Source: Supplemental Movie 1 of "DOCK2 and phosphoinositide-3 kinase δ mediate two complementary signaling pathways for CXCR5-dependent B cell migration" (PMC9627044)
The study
The authors use in vitro chemotaxis assays and imaging in living mice to ask what the Rac activator DOCK2 and the PI3-kinase catalytic subunit p110δ each do in B cell migration driven by the chemokine receptor CXCR5. Its ligand, CXCL13, is made in B cell follicles by follicular dendritic cells (FDCs) and other stromal cells.

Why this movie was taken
It compares two kinds of B cell in the same follicle. Purified wild-type B cells (green) and p110δ D910A/D910A B cells, whose p110δ is catalytically inactive (blue, looks cyan), were dye-labelled and injected into a wild-type mouse 12-48 h before imaging. The FDC network is white; the methods describe labelling it with anti-CD35 antibody injected into the footpad. Two-photon microscopy of the exposed popliteal lymph node; z-stacks (4 µm spacing) every 20 s. One panel, 61 frames, clock in min:s from 00:00 to 20:00. Scale bar 40 µm.

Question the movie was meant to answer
Where are the two kinds of B cell relative to the FDC network, and how do their movements compare, if they differ at all?

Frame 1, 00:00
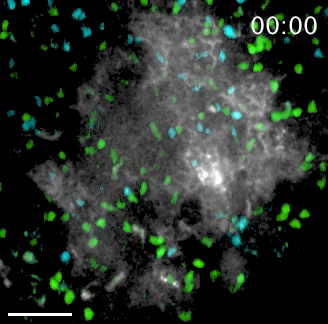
A B cell follicle in a living lymph node is a search ground. Follicular dendritic cells (FDCs) form a branching scaffold that, from other work, displays captured antigen, and with other stromal cells they supply CXCL13. Naive B cells sense CXCL13 through CXCR5, a Gi-coupled receptor. DOCK2 then activates Rac, which drives actin assembly at the leading edge, while p110δ makes PIP3, a membrane lipid that can help recruit and orient that machinery. The experiment asks whether B cells need p110δ's catalytic activity to enter the FDC area and move there. Because both kinds of B cell share one wild-type follicle, a difference would point to the B cells rather than the stroma.

At the start, the anti-CD35-labelled FDC network is broad and reticular, with a dense core and cell-sized gaps. Wild-type cells lie throughout it and around its edges. p110δ-mutant cells also lie over the network, especially its upper half, as well as outside it, so inactive p110δ does not obviously exclude them. Wild-type cells look more numerous, but without the injected ratio that says little about homing. Both populations include rounded and elongated cells; elongation suggests crawling, but one frame cannot show speed or direction, and if this is a depth projection, overlap need not mean contact.

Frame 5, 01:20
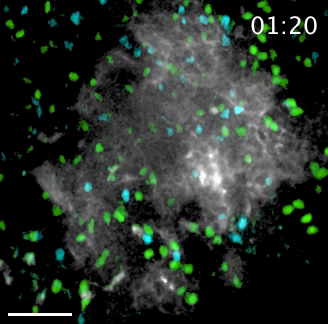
Both kinds of B cell are crawling through the follicle while its stroma stays put. The FDC core and several elongated bodies at its lower edge barely move, so the cells' shifts are not tissue drift. One wild-type cell at this edge travels about 8 µm in 80 s, roughly 6 µm/min, and its neighbours rearrange, elongating and rounding up again. That is probably amoeboid crawling, with Rac-driven actin pushing the front.

The p110δ-mutant cells are motile too, but several followable ones gain little ground: two beside the lower right network hardly move, and one at the lower edge shifts only about 3 µm. A wild-type cell next to it is almost as slow, so local crowding or pausing could explain such single cells as well as weak PIP3 signalling. Another mutant emerges beside a stationary body and brightens, probably by moving in depth, which flat tracks would miss. Catalytic p110δ is therefore not essential for movement here. Yet a difference already shows across the follicle: cells followed throughout these 80 s gain a median of about 6 µm if wild-type and 3 µm if mutant, although the ranges overlap.

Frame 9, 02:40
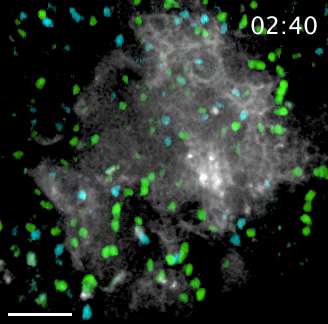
Both kinds of B cell keep crawling, and neighbours in the same surroundings differ. Two that flanked one stationary body at the network's lower edge have parted: the wild-type cell moves about 8 µm around it in 80 s, while the p110δ mutant stretches against it without gaining ground, so crowding alone looks a weaker explanation for its slowness. The mutant pair at the lower right edge also remains nearly still.

Yet two other mutants over the network's lower left cover about 6-7 µm, one elongating as it goes, close to wild-type speeds here. Rac activation through DOCK2 may sustain such crawling without p110δ-made PIP3, but this movie cannot show those signals.

Wild-type cells line up along the right flank, perhaps sharing stromal paths. FDC processes sharpen and fade across the network, suggesting a depth shift, so cells that vanish, like the mutant beside the bright core, need not have migrated.

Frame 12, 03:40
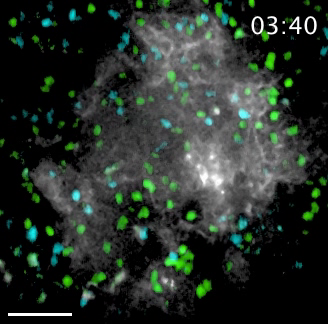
Wild-type B cells are out-crawling the nearby p110δ mutants over this minute, though the two ranges still overlap. At the network's lower-left edge, touching wild-type cells separate, one travelling about 9 µm, and the wild-type cell above the stationary body moves off by about 6 µm. The mutant beside that body rounds up and stays. The two mutants that looked nearly wild-type earlier now cover only about 4-5 µm, and one does most of this in 20 s before stalling. Mutants may therefore pause more often, as might happen if PIP3 helps keep Rac active at one front, but some wild-type cells also stand still.

The mutant pair at the lower right has barely moved since 01:20. Below the network, wild-type cells regroup around a nearly stationary mutant.

The right-flank file is breaking up, weakening my shared-path idea. FDC rings fade and appear together, more likely a depth shift than remodelling.

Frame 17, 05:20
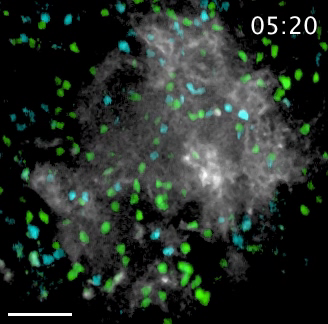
Inactive p110δ leaves these B cells able to resume crawling after a pause. The mutant held beside the stationary body at the network's lower edge now detaches and travels about 8 µm in 100 s, in two bursts separated by a stall. Its earlier slowness was therefore not a fixed trait, and I gave crowding or contact too little weight. A mutant over the lower-left network also covers about 8 µm, while its neighbour gains only about 2 µm. A mutant beside the bright, still one over the right network moves mostly in the first 40 s, then stops.

Wild-type cells again set the faster pace: one climbs about 12 µm into the lower-left network, roughly 7.5 µm/min, with few pauses. Perhaps PIP3 helps keep Rac active at one front and so prolongs runs, but another wild-type cell there manages only about 5 µm.

The wild-type cluster below the network loosens, so it was a transient encounter, while the mutant within it shifts about 5 µm. The lower-right mutant pair still barely moves.

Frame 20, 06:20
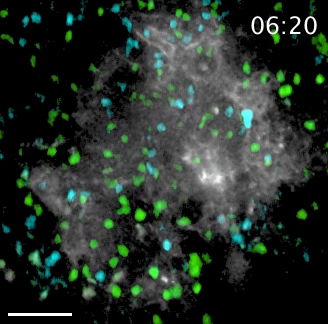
Wild-type B cells again cover more ground than nearby p110δ mutants, apparently by pausing less. At the lower-left network, one wild-type cell advances steadily about 7 µm in 60 s, with no obvious stall. Above the stationary bodies, two others travel roughly 6 and 9 µm and meet, while a third barely moves. A wild-type pair farther down meets, rearranges and separates, so contact need not arrest these cells.

Most followable mutants across the lower network gain only about 0-4 µm, and the lower-right pair remains anchored. This fits weaker or shorter Rac-driven protrusion without p110δ-made PIP3, but is no proof: a wild-type cell overlapping a stalled lower-left mutant is equally still.

The mutant that had resumed crawling beside the stationary body fades out after 05:40, probably in depth, so its run cannot be judged further. Over the right network, the bright mutant shifts about 3 µm as another comes against it, forming an hourglass; this is probably two touching or overlapping cells.

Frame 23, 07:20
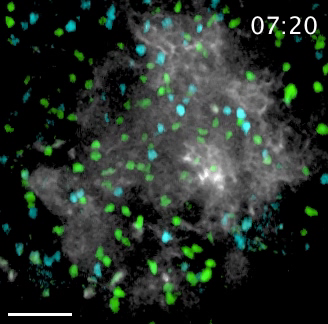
Wild-type B cells meet and part quickly, so contacts between them remain brief interruptions of migration. Below the FDC network, a tight wild-type group opens into separate cells by 07:00. Nearer the network, a touching pair separates within 40 s, while two other wild-type cells crawl about 9 and 6 µm in 60 s toward each other, slowing as they meet. Others lag at 3-5 µm, including one that comes against a stationary body.

Most followable p110δ mutants still move less. The mutant below the network waits about 20 s, then advances roughly 5 µm; another does most of its 4-5 µm in the last 20 s. The lower-right pair hardly moves. One mutant over the central network, however, travels about 8 µm with little pausing, reaching or overlapping another mutant. Catalytic p110δ is thus dispensable for some sustained runs; its PIP3 may make them more likely.

The hourglass resolves into two mutants, confirming overlap or contact; once apart, both gain only about 2 µm.

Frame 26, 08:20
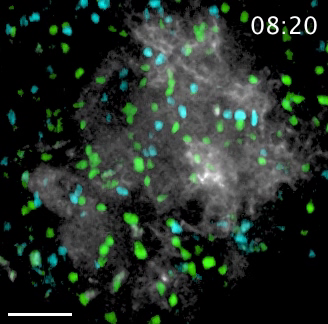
Inactive p110δ does not prevent these B cells from making a sustained run. The mutant below the FDC network, which had just left a pause, advances about 8 µm in 60 s without an obvious stall. It reaches or overlaps a wild-type cell that shifts only about 4 µm. Over the right network, the lower of the two separated mutants waits about 20 s, then elongates and covers about 7 µm, while the other stays put beside an equally still wild-type cell. Residual PIP3 from other PI3K isoforms, or DOCK2 recruitment by phosphatidic acid as described in neutrophils, might support such runs.

Most other followable mutants still gain about 0-5 µm, and the lower-right pair remains anchored. Wild-type cells make the longest excursions: one below the network climbs about 9 µm in 40 s, then merges in outline with another, and a touching pair nearby moves off and draws apart. The difference therefore looks like how often cells run rather than whether they can.

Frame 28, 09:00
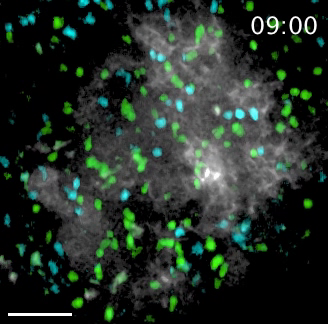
Both kinds of B cell alternate runs with pauses, and over these 40 s they overlap more than in the minutes before. The longest clear runs are still wild-type, about 8 µm in cells outside the network, but most wild-type cells gain only about 3 µm. Below the FDC network, a mutant shifts about 7 µm, faster at first, as it brightens. It is probably also moving through depth, so inactive p110δ permits fast displacement as well as long runs.

Most other followable mutants gain 2-4 µm. The mutant that had run over the right network slows and thickens, perhaps losing a dominant protrusive front, while its two mutant neighbours stay still. At the lower edge, a mutant gains about 3 µm beside a wild-type cell gaining only about 2 µm, so local conditions also slow normal cells. Nearly still cells remain about twice as common among mutants, so fewer mutant runs remain plausible. Mutants still occupy the network, so slower movement does not imply exclusion.

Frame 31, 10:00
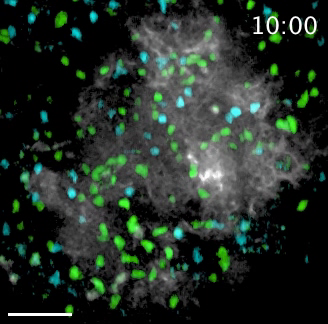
Wild-type B cells pull clearly ahead again around nearly still p110δ mutants, so the overlap of the previous interval did not last. At the network's lower edge, one wild-type cell leaves the side of a mutant and advances steadily about 8 µm in 60 s, while that mutant shifts only about 1 µm. Two neighbouring wild-type cells each gain about 9 µm, one in the last 40 s. Another separates from a cell at the stationary body and climbs about 7 µm until it nearly touches a mutant that has moved about 3 µm. Normal cells can therefore leave this site readily, which makes crowding alone a weaker explanation.

Over the right network, the mutants gain about 2-4 µm and two come together again. A touching mutant pair farther up separates, one moving about 5 µm, mostly in the last 40 s. This fits less persistent Rac-driven protrusion when p110δ makes no PIP3, though PIP3 and Rac are not visible here. The lower-right pair stays anchored. Some specks around it keep reappearing at the same spots, so they may be stationary dye-bearing material, perhaps debris inside a fixed phagocyte, rather than pure noise.

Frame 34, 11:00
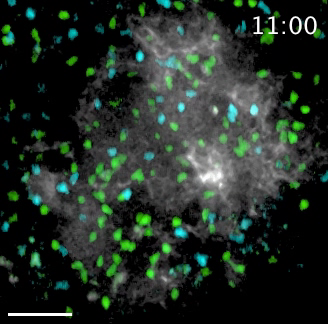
Wild-type B cells keep roaming the follicle in different directions, so CXCL13 here is probably sustaining motility more than drawing cells toward one point. At the network's lower edge, one wild-type cell crosses about 7 µm to meet another and slows, while the second climbs steadily about 10 µm in 60 s. In the lower-left network, another heads downward about 7-8 µm at an even pace, though a wild-type neighbour barely moves.

The clearest mutant run fades: a cell at the left edge of the network covers about 4 µm in 20 s, then slows to about 1 µm, totalling 6-7 µm. This would fit a Rac-driven front that starts without p110δ-made PIP3 but is poorly sustained, although one cell cannot prove it.

Contact has mixed effects. One wild-type cell emerges beside a nearly still mutant and slides 4-5 µm past it, while another moves slowly, only about 4 µm, as it tucks against a second mutant. The right-network mutants and the lower-right pair shift only about 2 µm.

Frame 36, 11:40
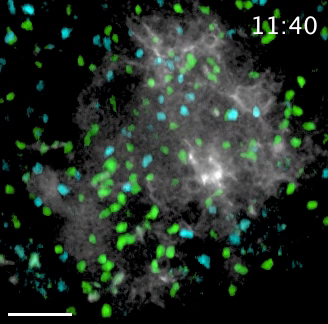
Wild-type B cells keep moving through brief encounters, while most followable p110δ mutants creep. At the lower-left edge, one wild-type cell crawls steadily downward about 7 µm in 40 s, roughly 10 µm/min. On the right flank, a cluster loosens as another leaves by a similar distance. Below the network, a wild-type cell covers about 4-5 µm in 20 s, then slows beside a neighbour. Such slowing without net arrest of the population suggests passing contact or local crowding, not stable adhesion.

Mutants in the central and right network gain only about 1-3 µm, and the lower-right pair stays put. The mutant below the network advances about 4 µm, mostly in the last 20 s. Another peels about 4 µm away from the wild-type cell tucked against it, which appears nearly still, so here the mutant is the more mobile partner. Weak PIP3 signalling may therefore make runs shorter or rarer without abolishing them. Where touching wild-type cells form files, however, 20 s sampling could let identities be confused.

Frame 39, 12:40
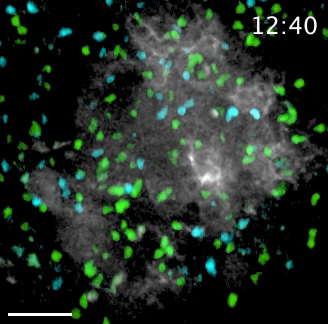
Several p110δ mutants begin or continue runs this minute, but the mutant population still trails: cells followed throughout gain a median of about 2 µm if mutant and 4.6 µm if wild-type. Below the FDC network, one mutant creeps until 12:00, then moves faster to total about 7 µm, while the wild-type cell beside it gains only about 3 µm. A mutant over the left network covers a similar distance at an even pace. At the lower right, one of the still pair finally draws about 5 µm away after 12:00; "anchored" was too strong, and a long pause fits better. Stalled mutants can therefore restart, perhaps when Rac activity rises enough to form a new front without p110δ-made PIP3.

The longest clear runs are still wild-type: at the network's lower edge, one cell climbs about 11 µm and meets or overlaps another. Nearby, wild-type cells draw up on both sides of a mutant that shifts only about 1 µm, and the right-network mutants change shape with little net movement. Below, two wild-type cells climb 6-8 µm and gather with a nearly still third.

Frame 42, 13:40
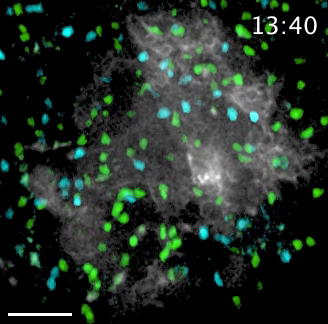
Inactive p110δ does not cap the speed a B cell can reach. The longest clear run this minute is a mutant's: at the network's left edge, it elongates and crawls outward about 11 µm without an obvious stall, then rounds up beside a still body. Below the network, another mutant travels about 9 µm away from the FDCs, and outside the network's left side a third covers about 10 µm. Rac activation without p110δ-made PIP3 can evidently suffice for fast crawling.

Other mutants show a burst then a stall, or barely move: one just below the network gains about 4 µm in 20 s and stops, while the central and right-network mutants shift about 0-2 µm. The mutant flanked by wild-type cells slips about 6 µm downward as they close over it, although overlap partly hides its outline.

Wild-type cells run more uniformly: below the network, several climb steadily about 5-7 µm, one joining a loose group. About half of the followed mutants gain less than 2 µm, against a fifth of wild-type cells, so the difference still fits how many cells are running rather than top speed.

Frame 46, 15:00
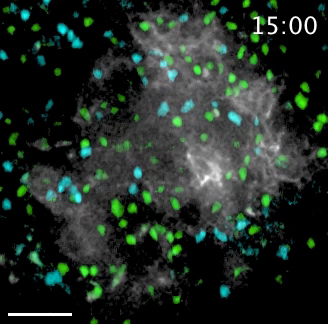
Wild-type B cells again run farthest, and the mutant they had surrounded shows how a p110δ-inactive cell can lag without being immobile. As two wild-type cells file away along the FDC network's lower edge, each covering about 13 µm in 80 s (roughly 10 µm/min), that mutant stays put for 40 s, then backs up into the network by about 6 µm. It starts moving once its neighbours draw clear, so crowding may have held it, as may slow rebuilding of a Rac-driven front without p110δ-made PIP3.

Other mutants also alternate: the one leaving the FDCs pauses, runs about 8 µm, and slows; a lower-left mutant covers about 8 µm, then stops against a still mutant. Central and right-network mutants shift only about 1-3 µm. Yet outside the network, one apparently travels about 10 µm to join another.

A touching wild-type cluster merges in outline and opens into separate cells, though one wild-type cell nearby moves only about 2 µm. Over these 80 s, nearly still cells are about equally common in both kinds, so the wild-type lead now lies mainly in the longest runs.

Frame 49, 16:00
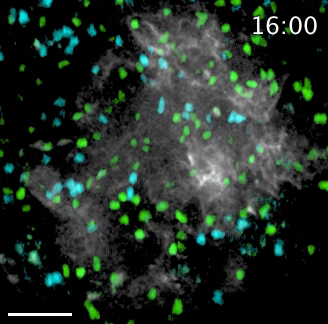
Wild-type B cells stay in long runs while most mutants linger, even where their labelled neighbours have moved off. Beside the network's lower edge, one wild-type cell crawls steadily about 11 µm in 60 s. Another apparently covers about 12 µm past a stationary body.

The mutant that had backed into the network stays put for 40 s, then edges about 3 µm back out as wild-type cells climb around it. Another just above drifts about 4-5 µm. Its stall without close labelled neighbours weakens crowding as the sole explanation, though unlabelled host lymphocytes probably fill the apparent gaps. Slow rebuilding of a Rac-driven front without p110δ-made PIP3 remains plausible.

Outside the upper left network, mutants bunch into a loose cluster beside a pale stationary body, some arriving by runs of about 7-10 µm. They are therefore not all slow here, and a local attraction, a shared path or rising depth could each gather them. The lower-left mutant group reshuffles by about 3-5 µm, and central, right and lower-right mutants gain about 1-2 µm. A central wild-type cell shifts only about 2-3 µm. Both kinds therefore still pause, and mutants still occupy the network.

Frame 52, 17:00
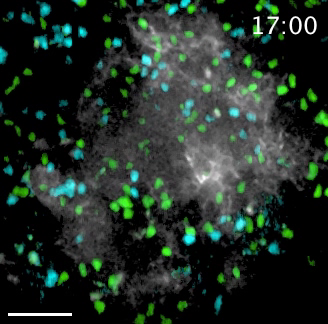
Several p110δ mutants restart in this minute, including long-stalled ones, so their slow state is reversible. In the right network, one of a touching pair steadily draws off about 7 µm while its partner shifts only about 3 µm. In the upper central network, an elongated mutant apparently covers about 11 µm, fastest in the first 40 s, then rounds up. These runs are in the wild-type range, so Rac-driven protrusion can evidently be sustained without p110δ-made PIP3.

At the network's lower edge, a wild-type cell travels about 11 µm and a mutant about 7 µm until they touch or overlap. The wild-type cell moves fastest in the first 20 s, before they meet, so contact alone does not explain its slowing. Beside them, two mutants gain only about 2 µm as a wild-type cell closes about 5 µm on one of them. Farther left, wild-type cells bunch around a mutant pair that moves just 2-3 µm, so local crowding still confounds the comparison. The two kinds overlap strongly here, though more mutants still linger.

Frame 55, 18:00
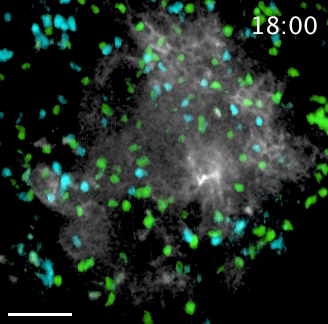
Wild-type B cells again sustain the longer runs within the FDC network, while a p110δ mutant's recent restart is winding down. The mutant drawing away from its partner in the right network covers about 6 µm in 60 s, mostly in the first 40 s, then slows and rounds up as the partner shifts only about 2 µm. A Rac-driven front that forms but decays without p110δ-made PIP3 would fit this, though wild-type cells also stall. Below the bright core, a wild-type cell crawls about 11 µm with no stall; at the lower edge another slides about 7 µm around a mutant that gains under 3 µm, so that contact does not hold it.

Contacts differ in how long they last. The lower-left mutant clump opens, its members separating by about 5 µm each, but the mutant cluster outside the upper left network persists as its members rearrange. Wild-type cells also pack into a tight mass on the right flank, so gathering is not peculiar to mutants. Outside the network, one mutant apparently runs about 13 µm, dimming as it leaves the field, while a wild-type cell above the lower-edge mutants stays almost still. The ranges therefore still overlap, and mutants remain in the FDC area.

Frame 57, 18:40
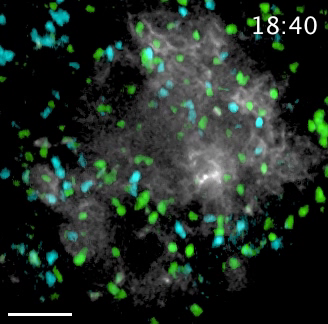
Both kinds of B cell use brief encounters as turning or parting points, and over these 40 s their displacements largely overlap. At the FDC network's lower edge, a touching mutant and wild-type cell separate in opposite directions, each by about 6 µm. The mutant elongates and moves faster in the last 20 s, as if a Rac-driven front were strengthening without p110δ-made PIP3.

The longest clear runs are again wild-type, but only just: two cells along the lower right flank each travel about 7 µm, one leaving the still mutant beside it. In the lower-left network, a mutant creeps about 4 µm until it meets another that barely moves. Left of the network, two elongated mutant masses open into separate cells, so these were temporary groupings. The mutant cluster outside the upper left network and the wild-type mass on the right flank stay together, however, so not every gathering disperses within a minute.

The right-network mutants shift only about 1-2 µm, but three wild-type cells around the bright core do no better. Local conditions therefore still limit both kinds, and mutants remain within the FDC area.

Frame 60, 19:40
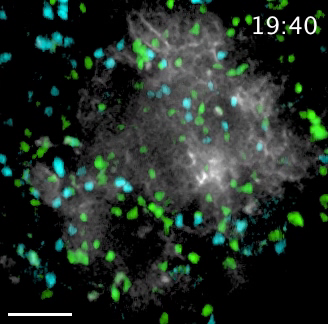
Both kinds of B cell remain mixed over and around the FDC network, and their speeds still overlap. At the network's lower edge, one wild-type cell crawls steadily about 10 µm in 60 s. Over the left network, a touching wild-type pair parts in opposite directions, by about 8 and 7 µm, which again argues against a pull toward one point. Yet the dense wild-type mass on the right flank and the mutant cluster outside the upper left network both hold together, so local gathering accompanies the wandering; identities inside them are uncertain.

Several p110δ mutants nearly match the faster wild-type cells: one outside the lower-left network covers about 8 µm, slowing last, one along the lower edge slides steadily about 7 µm, and others outside the upper left network gain about 8 µm. The mutant whose front I guessed was strengthening gains about 5 µm in 40 s, then stops. The right-network mutants shift only 3-4 µm, one dimming, probably in depth.

Catalytic p110δ thus looks dispensable for presence in the FDC area and for crawling there. It may favour frequent or longer Rac-driven runs, but linking that to Rac needs a direct reporter.

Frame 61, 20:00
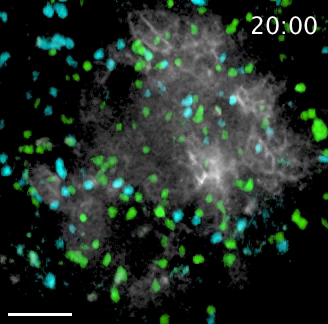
In these last 20 s, both kinds of B cell keep crawling, with almost equal median displacements of about 1.4 µm for wild-type cells and 1.3 µm for mutants; one short step cannot separate them. Along the FDC network's lower edge, several wild-type cells gain about 2-4 µm as their touching file opens into separate cells. Over the right network, a mutant slips about 4 µm from beneath a wild-type cell, matching the faster normal cells. The mutant cluster outside the upper left network is still present.

Across 20 minutes, both kinds remain over and around the FDCs, but tracked mutants crawl more slowly, at a median of about 3.9 µm/min against 5.4 µm/min for wild-type cells, and they turn more between steps. The gap is as large over the FDC network as outside it. Catalytic p110δ therefore looks dispensable for access and crawling, while its activity supports faster, straighter runs. DOCK2 could sustain much of the remaining motility, as lymphocyte DOCK2 activity is reported to be independent of PI3K (PMC8458560), but this movie does not test it. Any difference in FDC positioning still needs counts relative to the injected ratio and tracking in depth.

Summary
A follicle is a search ground in which B cells crawl over an FDC network that barely moves. From other work, CXCL13 signals through CXCR5, DOCK2 activates Rac to drive frontal actin, and p110δ-made PIP3 can help recruit and orient that machinery. None of these signals is visible here.

At 00:00 both kinds of B cell lay over and around the network. Over 20 minutes, tracked wild-type cells crawled at a median of about 5.4 µm/min and mutants at about 3.9 µm/min. Mutants were nearly still more often and turned more between steps. Yet stalled mutants restarted at 05:20, 12:40 and 17:00, and one ran about 11 µm by 13:40. Catalytic p110δ is therefore not required for fast crawling, but it supports frequent, straighter runs. Residual PIP3 could explain what remains, as could DOCK2, whose activity in lymphocytes is reported to be independent of PI3K (PMC8458560).

Most contacts were brief, and neighbours often moved in opposite directions, so the follicle looked like a site of wandering search more than convergence. Two gatherings lasted longer: mutants outside the upper left network from about 16:00, and wild-type cells on the right flank from about 17:40.

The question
Largely answered for this follicle. Both kinds occupy the FDC area throughout. Roughly half of the mutants lie over the network at any time, a share close to that of wild-type cells, so inactive p110δ does not exclude B cells from it. They differ in movement: mutant speed is about 72% of wild-type, and the gap is similar over the FDC network and outside it, so conditions within the FDC area alone do not explain it. It appears in most intervals, and nearly vanishes over short ones (18:40, 20:00). The ranges overlap, with a randomly chosen mutant track beating a wild-type one about one time in four. I read this as a moderate defect in speed and persistence, not a block. These are flat tracks from one follicle, so depth movement, label effects and crowding by unlabelled cells remain, and relative enrichment at FDCs needs the injected ratio.

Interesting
1. One mutant at the network's lower right stays within about 4 µm of the same place from 00:00 to 20:00, although its partner left after 12:00. It could be tightly adherent, dying or engulfed. Leaving that area out does not remove the speed gap. I am fairly sure of the position, but not that it is one living cell. Viability and macrophage markers would test this.

2. Stationary bodies beside the network persist throughout, one at the far lower left carrying mixed signals, and some specks near the parked mutant recur at fixed spots. They may be macrophages that are autofluorescent or hold dye or antibody; identity is a guess. Spectral imaging and CD169 or MerTK staining could identify them.

3. Mutants gather outside the upper left network beside a pale stationary body and stay clustered to the end, while wild-type cells dominate the right flank. Visible mutants also become more numerous and brighter over the movie, whereas wild-type numbers hold steady. Local entry, a local cue, or a slow depth shift could cause this. Confidence in the cluster is high, in its cause low; swapping dyes and imaging deeper stacks would test it.

